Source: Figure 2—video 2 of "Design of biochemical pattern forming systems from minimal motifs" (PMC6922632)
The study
The authors work with purified E. coli Min proteins on a flat, glass-supported lipid bilayer under an open buffer reservoir with ATP; no cells are present. MinD is an ATPase that binds membrane in its ATP form; MinE stimulates that ATPase. They cut MinE down to a short MinD-interacting peptide and add single features back to ask what each contributes.

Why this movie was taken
It tests one construct, MinE(2-31)-msfGFP-His, which has the MinD-interacting part plus MinE's membrane targeting sequence, fused to monomeric superfolder GFP. Conditions: 1.8 µM MinD, 50 nM MinE construct, DOPC:DOPG 2:1 bilayer. MinD in these assays is partly Alexa647-labelled. The colour key is not stated; magenta is probably MinD and cyan/blue probably the GFP-tagged MinE. The view appears to be a whole chamber stitched from a 5 × 5 confocal tile scan, so the regular dark grid is probably from stitching; the rounded outline is the chamber edge. Scale bar 1000 µm. Frame interval and total duration are not given.

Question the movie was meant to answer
How are the two proteins distributed over the membrane, and does this change with time?

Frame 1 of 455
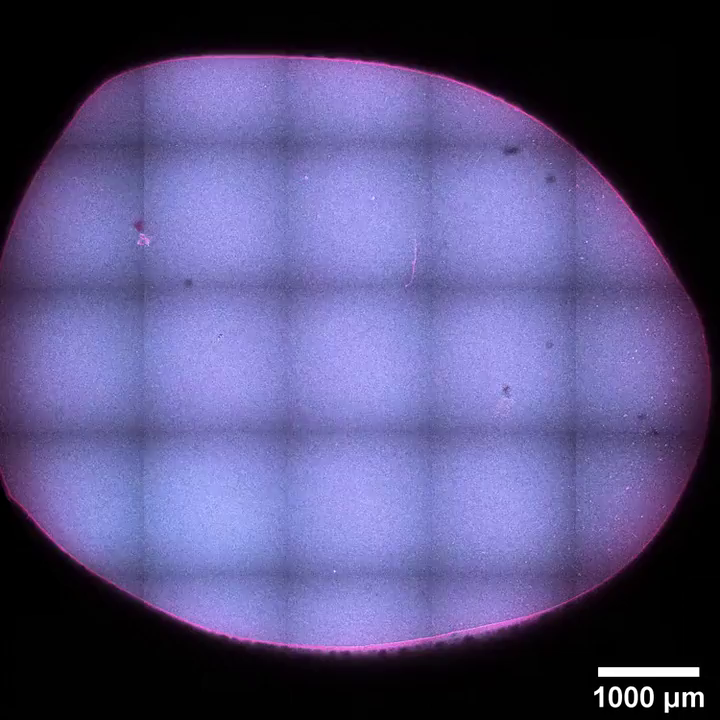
MinD binds ATP, dimerises and inserts an amphipathic helix into the bilayer, where bound dimers help recruit more MinD. MinE docks on this MinD, triggers ATP hydrolysis and releases it to the buffer, where it exchanges ADP for ATP before rebinding. With full-length MinE, this cycle of cooperative attachment and stimulated release is known to make travelling waves. The construct here keeps the MinD-interacting stretch and the membrane targeting sequence, which could let MinE linger on the lipid after its MinD leaves and catch another nearby, but it lacks MinE's own dimerisation domain and its latent-to-active switch. The experiment asks whether membrane anchoring is enough to turn recruitment and release into spatial or temporal order, with MinD in 36-fold excess.

At this moment MinD and the peptide appear to share the membrane almost evenly across several millimetres, with no bands, spirals or protein-poor zones; the grid is stitching. The close-up shows only fine grain and a few isolated defects or aggregates. The stronger probable MinD signal along the rim may be protein on the chamber wall. One frame cannot tell a steady balance of binding and release from one phase of a membrane-wide cycle, or from a layer that has yet to become unstable.

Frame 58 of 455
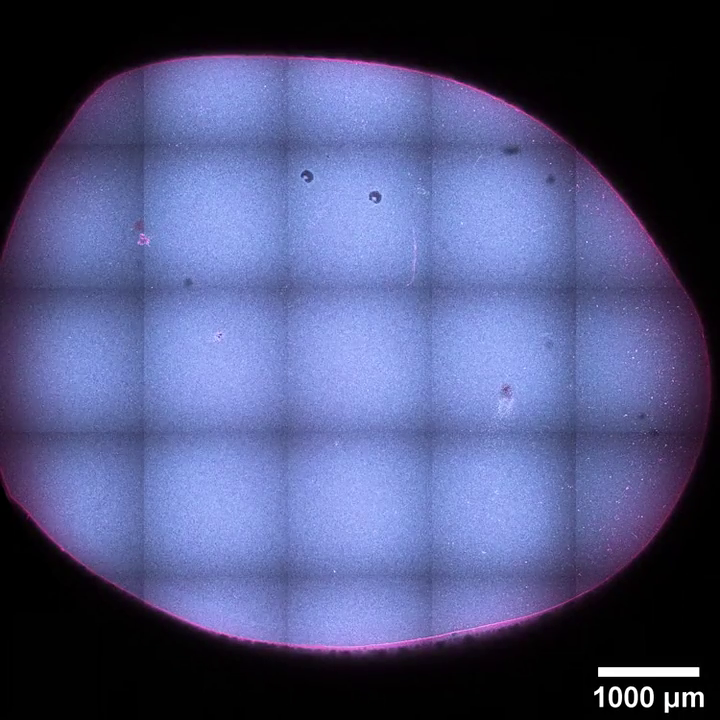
The near-uniform protein layer is probably starting to break down locally, which favours the earlier option of a layer not yet unstable. First, the balance shifts gradually across the whole membrane, with the probable MinE signal gaining on MinD, mostly in the first half of the interval. Peptide accumulating on the lipid, or net MinD loss, would do this; Alexa647 bleaching could contribute.

Then, late and abruptly, two protein-poor discs about 100 µm wide open where small bright specks already sat, each with a brighter patch inside. Probably the peptide there has reached a density at which release outruns recruitment: MinD detaches, docked peptide follows, and reloaded MinD-ATP begins to rebind in the cleared centre. The specks may be defects or aggregates that tip the balance first. Depletion with recovery inside it would fit a nascent wave source, but a bubble or patch of lost bilayer remains possible until the discs spread.

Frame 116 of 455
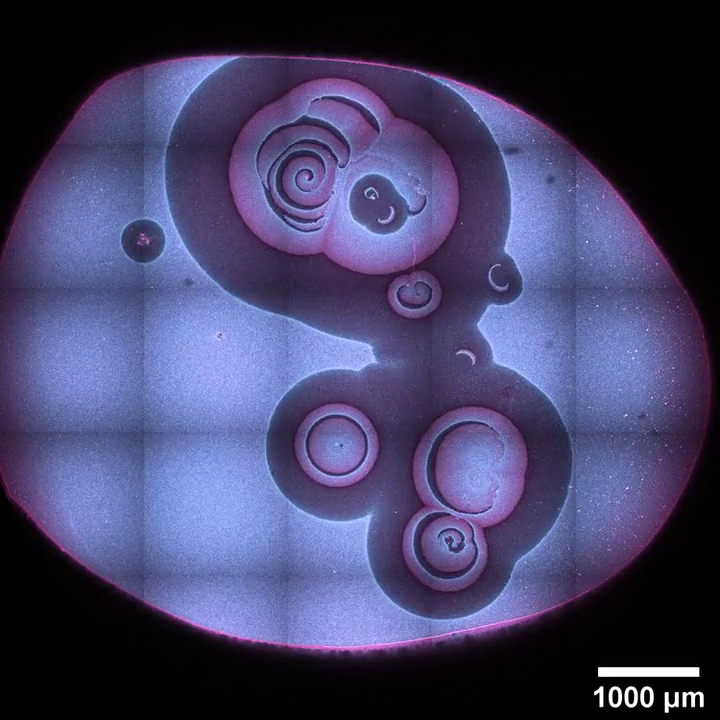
MinD and the peptide now organise themselves into travelling waves, so MinE's own dimerisation and switching are not required here. The cleared discs spread to millimetres and fuse, and protein returns inside them, which rules out bubbles or lost bilayer. The outward detachment front carries a thin rim rich in probable MinE: as MinD leaves, membrane-anchored peptide probably concentrates on the remaining MinD and speeds its release. Behind it, MinD rebinds first at the edge of the recovering zones, and the peptide builds up further in. Recolonisation lags detachment, so the bare belt widens.

Where recovery starts as a broken arc, its free ends curl into spirals; a closed ring gives a target. Later turns have much narrower gaps, and one refilled domain has collapsed again from several spots, showing that the cycle repeats. New centres open at a scratch, an aggregate and small specks, supporting local triggering. In the narrowing bridge between two spreading domains, many small holes open almost together before either front arrives, then merge and join the domains. The layer there needed little push, perhaps because peptide freed at both fronts primed it. Elsewhere the layer ahead of the fronts stays nearly uniform, as expected of a metastable state.

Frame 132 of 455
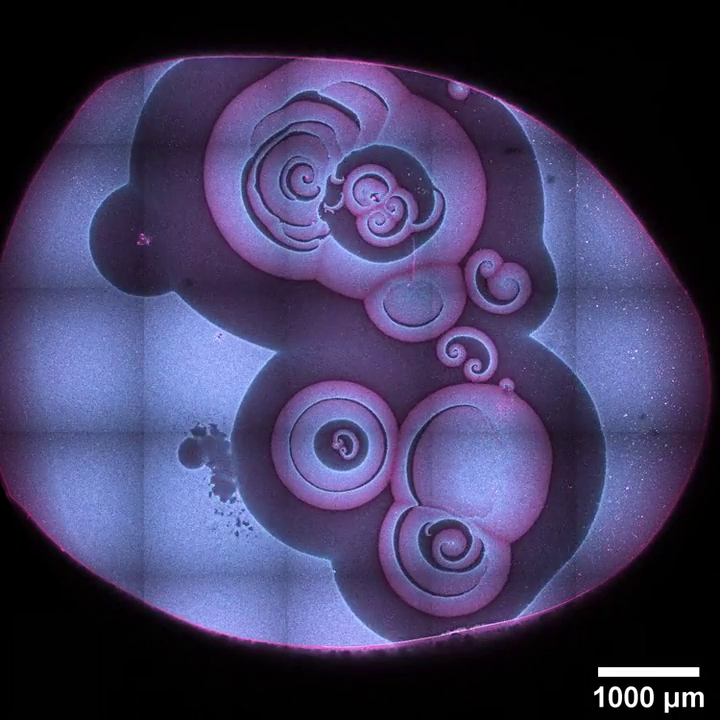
The MinD–peptide system is behaving as an excitable medium: both fronts keep advancing, and where they meet they fuse rather than cross. The cleared disc around the aggregate has merged with the main bare zone, and the recovering domain at the scratch has joined its larger neighbour. Two isolated crescents of rebound protein have curled at both ends into paired spirals, and the target's centre has emptied again around a new broken arc.

The second detachment ring advanced only about half as far as the first outer front, and its gap narrowed. Freshly rebound MinD probably carries too little peptide to be released as fast as in the mature layer, so recolonisation catches up. The aggregate's disc remains unrecovered inside, so release and rebinding need separate triggers.

Late on, many ragged holes open almost together in the untouched layer ahead of the target's front, repeating on a larger scale the burst in the bridge between domains. This layer too is probably nearing its release threshold and needs little or no push, though a cluster of membrane defects could also explain it.

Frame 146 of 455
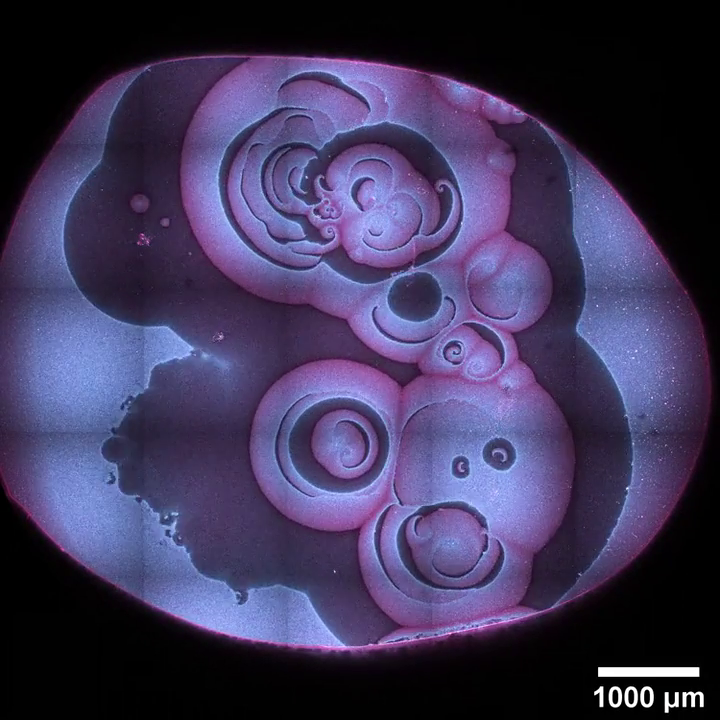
The untouched MinD–peptide layer beside the target now collapses mainly by nucleating new holes, not by steady front movement. Small holes keep opening just ahead of the ragged edge and merge, carrying it about two to three times as far as the smooth fronts. Because this zone advances with the collapse, a fixed cluster of defects is less likely; the layer is probably close to its release threshold, perhaps tipped by peptide freed nearby. Where two fronts pinch the remaining layer, the probable MinE signal brightens and leaves a fading haze, as if anchored peptide briefly outlasts its MinD.

Rebinding has now begun as two spots near, but not on, the aggregate, and along the chamber wall. In recovered domains, the scratch opens a hole that stays empty, while two other holes quickly gain crescents. The paired-spiral domain's gaps have largely healed and the target's second ring is partly closed: rebinding overtakes weak release waves, while the gap behind that ring widens.

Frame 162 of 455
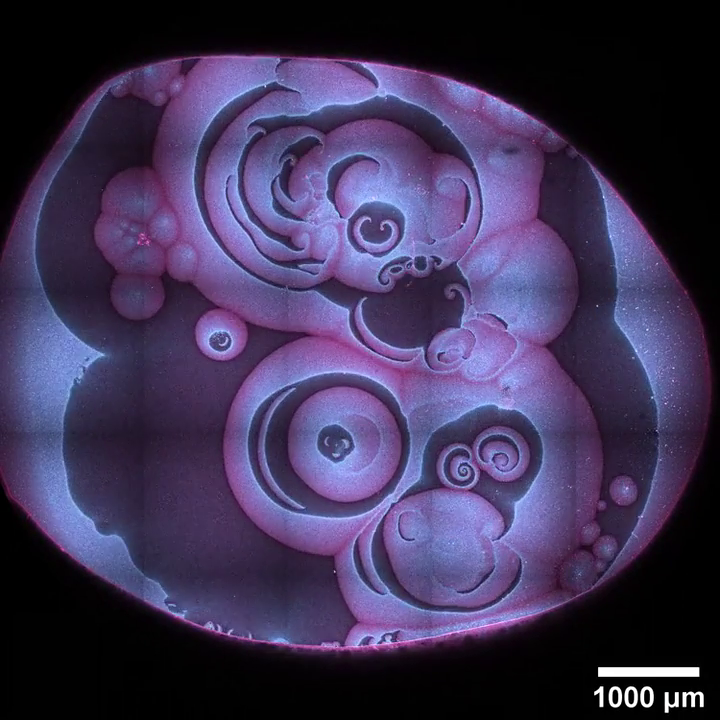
Recolonisation now starts in many places across the bare membrane. Separate discs led by MinD-rich edges appear around the aggregate, beside the chamber wall and at a small speck; those near the aggregate fuse into a scalloped domain without leaving gaps. The speck's disc opens a hole almost at once, which soon holds a crescent, while the aggregate's similar-aged discs stay closed. Age alone therefore does not set release; a local trigger probably matters.

In the target's core, the old spiral gap heals first. Several holes then open at the centre, where probable MinE is strongest, and merge around broken crescents, consistent with peptide build-up setting off release. Nearby, two holes fuse while their crescents wind into spirals. The scratch's hole widens and gains rebinding fragments only late, at its edge.

The ragged collapse smooths and slows from about three times to about twice the pace of the smooth fronts, with fewer holes ahead. The layer closest to its release threshold may therefore have been a susceptible patch, though what remains still gives way faster than elsewhere.

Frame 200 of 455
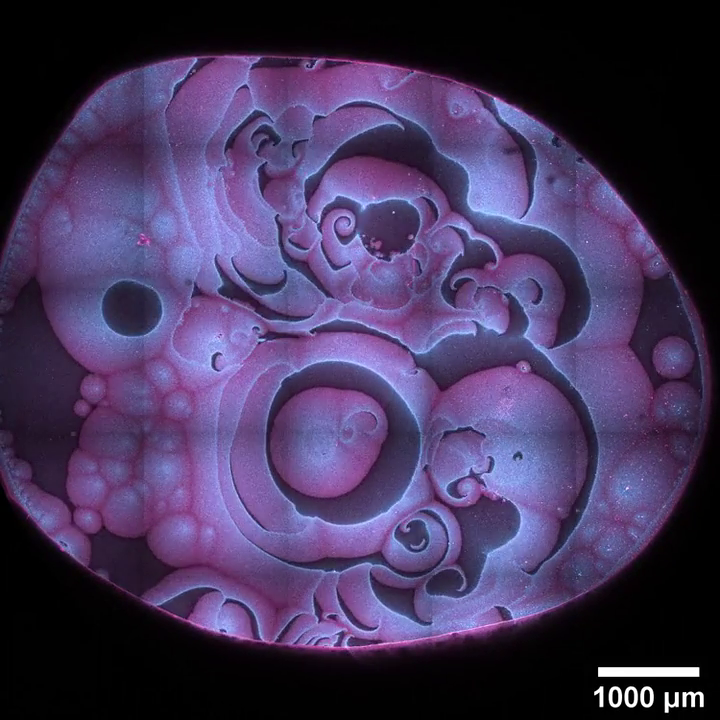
Nearly all of the first-generation layer has now been released, so almost the whole membrane has cycled at least once. Recolonisation is switching from advancing edges to fresh nucleation: beads of MinD-rich rebinding form along the chamber wall, and a cluster of discs appears in the long-bare area beside the target, grows and fuses without gaps. MinD reloaded in the buffer, with little anchored peptide left to oppose it, probably lowers the barrier to rebinding.

The aggregate's domain finally opens a hole, near the centre of one of its original discs rather than on the aggregate. Peptide build-up with age therefore matters more than my last note allowed.

In the target, crescents wind up and fuse into one recovering domain inside a widening release ring. Elsewhere, a new hole gains a crescent, closes into a disc and opens again inside, while the paired spirals largely heal before new holes break through beside them. Older areas are thus fragmenting into local, out-of-step cycles.

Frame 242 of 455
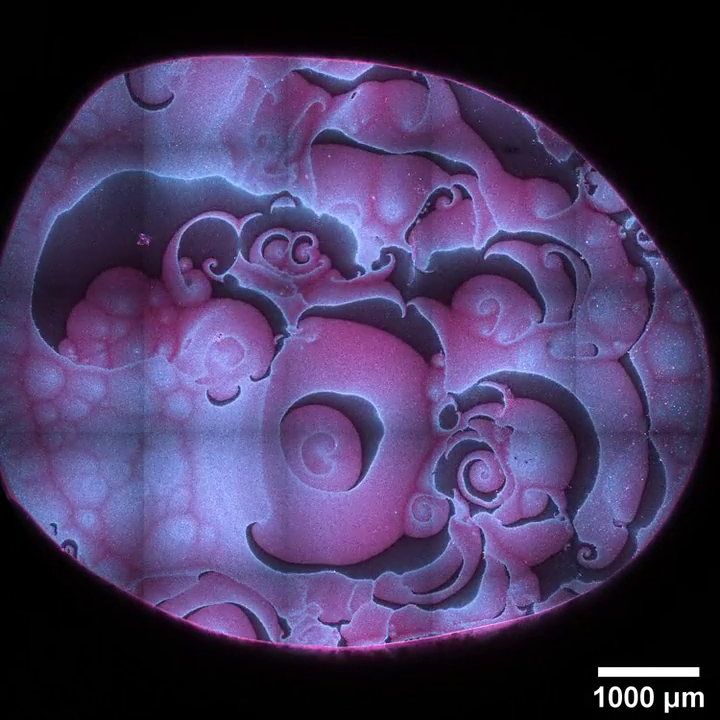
Release and rebinding now depend strongly on how recently each patch was refilled, as expected if peptide accumulates more slowly than MinD. The last bare membrane between the aggregate's domain and the chamber wall fills early; its merged discs then turn richer in probable MinE at their older centres, while their seams stay MinD-rich.

The hole in the aggregate's mature domain spreads widely and stays empty until discs nucleate at its margin beside these younger discs, where its front stalls. The aggregate itself still seeds nothing. The target's ring likewise stops and heals against recently refilled membrane but stays open on other sides. Such layers are probably refractory: too little peptide to sustain release.

The target's centre meanwhile opens a new hole, whose crescent winds into a spiral and partly closes its gap. In the large domain on the target's far side from the aggregate, a pinhole gains a crescent and expands into a broad release arc around rotating spirals, so local sources keep renewing the waves.

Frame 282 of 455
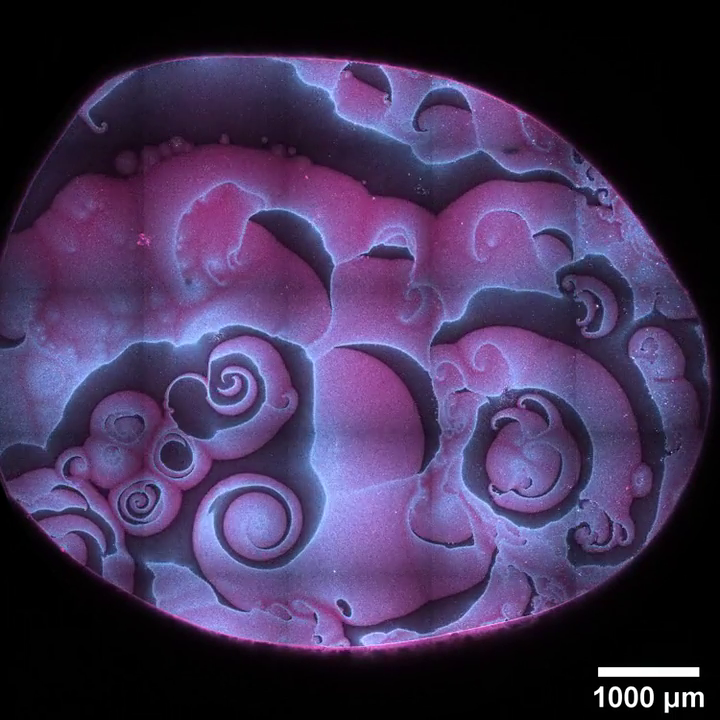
The layer that was too young to carry release has now matured and collapsed, which supports the idea of a refractory period that ends as peptide accumulates. In the merged discs beside the chamber wall, where probable MinE was strong, several pinholes open almost together. They fuse and gain crescents that wind into separate spirals, and the growing hole then joins neighbouring release fronts. The spirals' outer edges later fuse while some still enclose gaps. A mature patch in the domain on the target's far side repeats the sequence, ending as a recovering disc inside a release ring: a second target.

The old paired spirals heal instead, leaving fading MinE-rich outlines; probably anchored peptide outlasts the MinD it released. The free end of the central domain's edge curls into a broad spiral as the older layer beyond it clears.

Around the aggregate, recolonisation sweeps over it without visible disturbance, while release runs ahead to the far wall. Late, small MinD-rich discs nucleate just ahead of the rebinding edge, so that front too can advance partly by seeding.

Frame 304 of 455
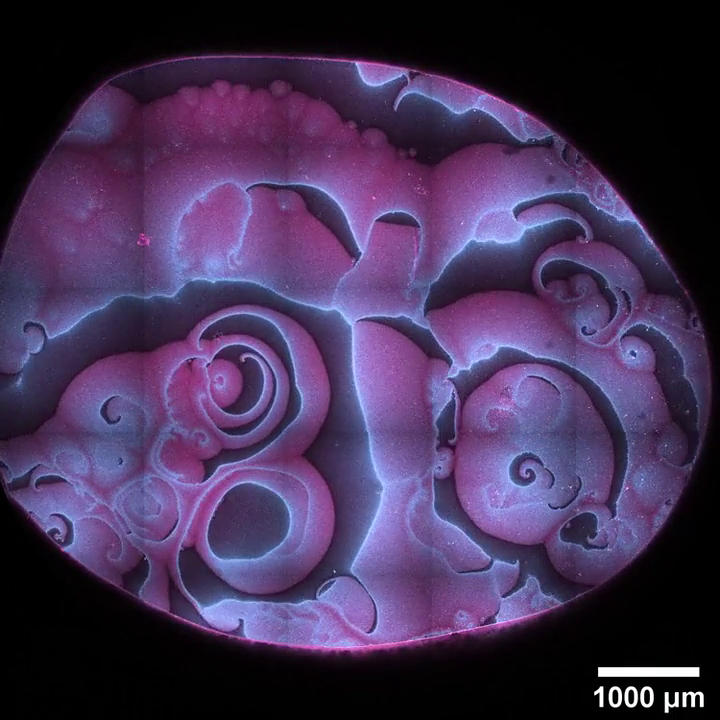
Peptide-driven release is now replacing a spiral with a large hole, while neighbouring gaps close by fresh rebinding. The broad spiral's mature centre opens a pinhole while its wound gap is still healing; a second hole merges with it, and the opening grows quickly to about 0.8 mm. The wound gap then closes to a fading outline rich in probable MinE. The hole stays empty, unlike many smaller holes that gained crescents. Peptide lingering on the cleared lipid may suppress rebinding there for a time; its MinE-like haze fits that but doesn't prove it.

Beside it, a disc's hole breaks into a larger gap, which MinD refills through a ragged, MinD-rich edge. The adjacent spiral's inner tip closes into a small disc inside rotating arms. A nearby healed disc reopens and winds up a new spiral, and the second target's core does the same after its older crescents heal.

Beyond the aggregate, seeded discs merge into the scalloped rebinding front, confirming that seeding helps drive it. Release meanwhile narrows the central mature layer, once the first target, to a strip.

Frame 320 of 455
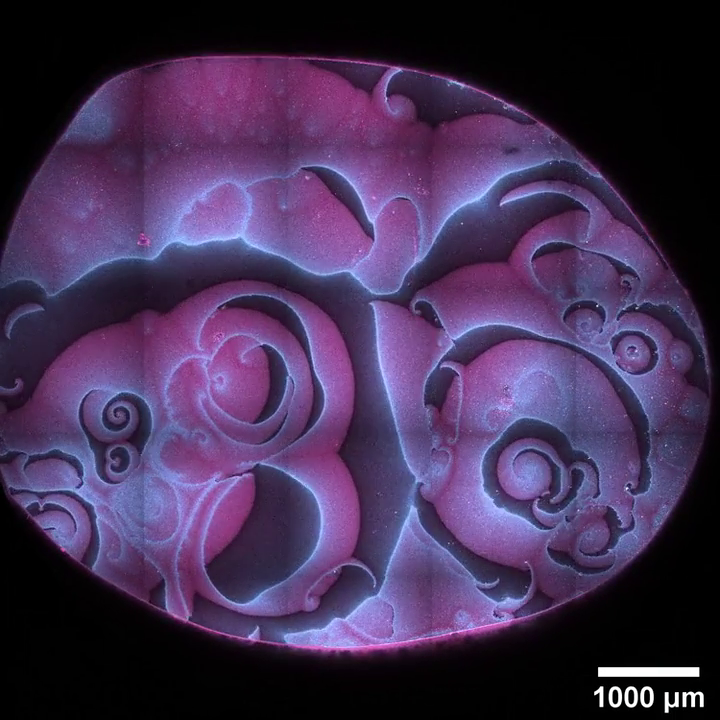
The large hole finally recovers, but only from one flank. MinD rebinds along the margin facing the recently healed spirals and spreads inward as a MinD-rich lobe, while release keeps advancing on the opposite side, so the hole moves sideways. The longest-cleared centre is not where rebinding starts, which weakens my idea that lingering peptide holds it off. More probably the flank layer was too peptide-poor to sustain release, leaving an edge from which MinD could recruit more MinD.

Next door, rebinding closes the thinner of the older spiral's gaps, leaving broad crescents. Mature patches do the opposite: two neighbouring holes wind up spirals and join, the second target's core spiral widens its gap and meets another hole, and small sources near the chamber wall beyond it become rings around recovering discs.

At larger scale, release cuts the central mature strip off from the aggregate's domain and pinches its other end. It also eats into that domain's near side, while rebinding beyond the aggregate reaches the far wall.

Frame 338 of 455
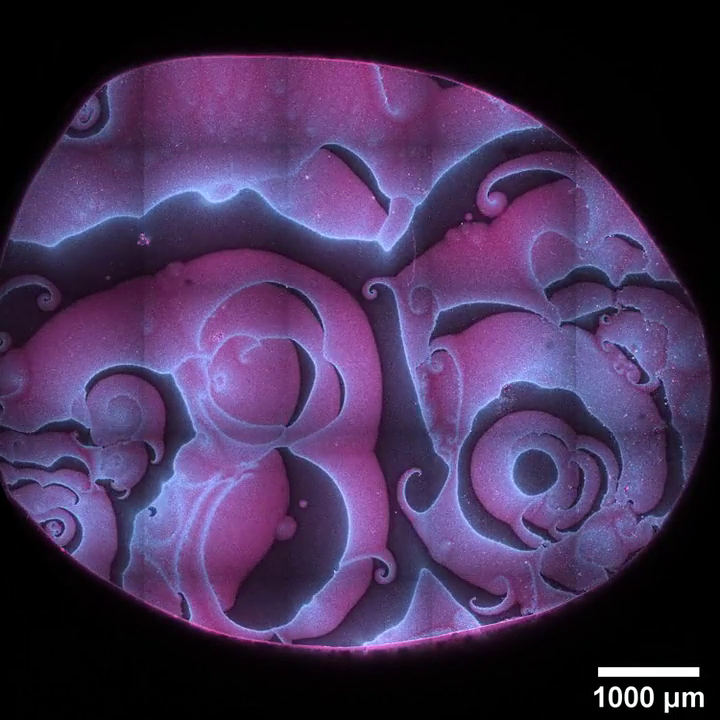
MinD now begins rebinding inside the large hole as well as from its flank: two small discs nucleate late on the bare membrane and grow while the flank's lobe advances. This qualifies my last note, because a pre-existing edge helps but isn't required. Seeding also adds discs ahead of other rebinding fronts.

Mature, probably peptide-rich layers do the reverse. The second target's core spiral opens a central hole that grows to about 0.4 mm and is still empty, and a MinE-rich patch near the chamber wall beyond the aggregate breaks open around a crescent that winds into a spiral. The two spirals joined last interval merge into one recovering domain as release around them spreads.

The long release front passes over the aggregate without visible disturbance, so the aggregate now seems to trigger neither step. Where release has cut the central strip, its free end curls into a small spiral, as excitable media do at a broken front. In the central domain, arms touch and split the outer gap, probably because the layer there is too young to sustain release.

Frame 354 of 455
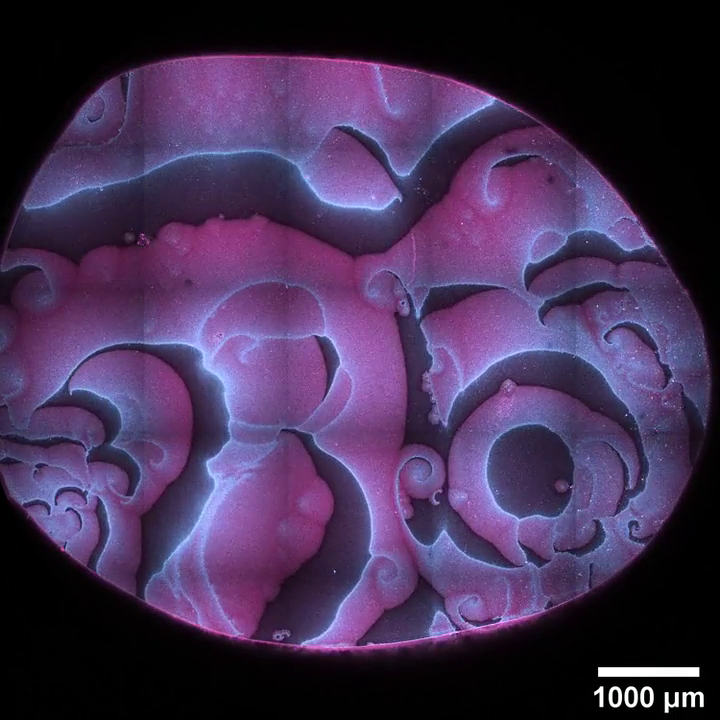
The central MinD–peptide domain is joining its neighbours as their rebinding edges meet and fuse, shutting both ends of the bare corridor between it and the second target. Its outer gaps heal by mid-interval, leaving MinE-rich outlines, which supports the idea that this young layer can't sustain release. The gaps of the upper-left and upper-right spirals also mostly fill.

Mature layers keep losing protein. The second target's core hole doubles to about 0.9 mm, and only late does one small disc nucleate inside. In the large hole, the seeded discs merge with the flank's lobe while release continues opposite, leaving a migrating crescent. Both holes suggest that rebinding on cleared membrane needs a rare seed, perhaps once peptide has left.

Release also pares the old strip beside the second target to a wedge, then MinD-rich beads form along its edge: release has probably stalled there, letting MinD rebind. A disc appears beside the aggregate, but others form elsewhere, so a special role remains unproven.

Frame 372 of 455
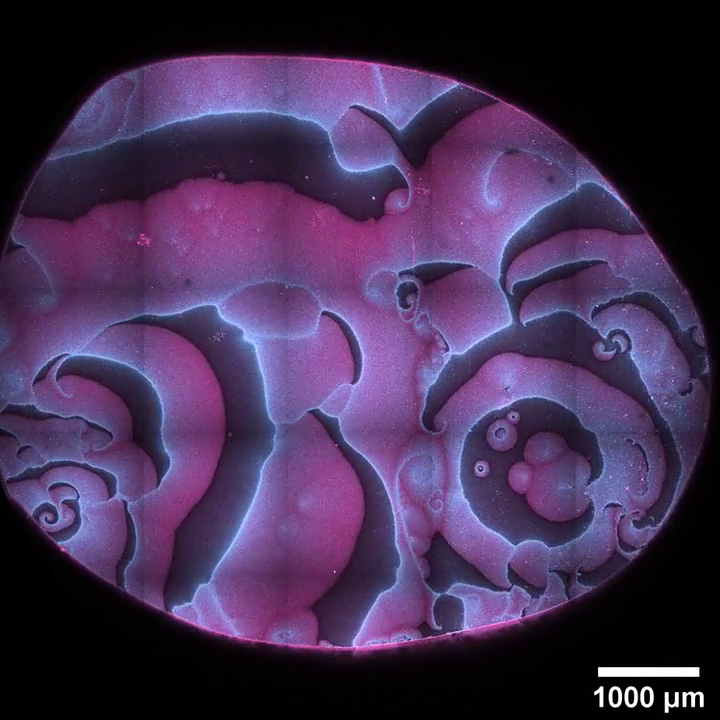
MinD and the peptide now run a steady travelling pulse across the upper chamber: the release front and the rebinding front behind it each advance about 0.4 mm, so the bare belt between them keeps nearly the same width. Release moves at about 21 µm per frame, the same pace as the first smooth fronts; rebinding has sped up from about 15 µm per frame to match it, helped by seeding at its edge. The early belt widened because rebinding was slow. The rebinding front engulfs the aggregate and its neighbouring disc, and the aggregate opens no hole, which further weakens any trigger role.

In the second target's core hole, the first disc grows and others nucleate late, fusing without gaps. Three small discs apart from the cluster, however, open around bright centres almost as soon as they form. My age-dependent refractory rule is therefore incomplete: leftover peptide or a defect probably starts release there.

MinD also fills most of the corridor between the central domain and the second target; its MinD-rich seams suggest peptide-poor, recently bound layer. The upper spirals' gaps heal to MinE-rich outlines, while a mature patch toward the nearby chamber wall winds up a new pair of spirals.

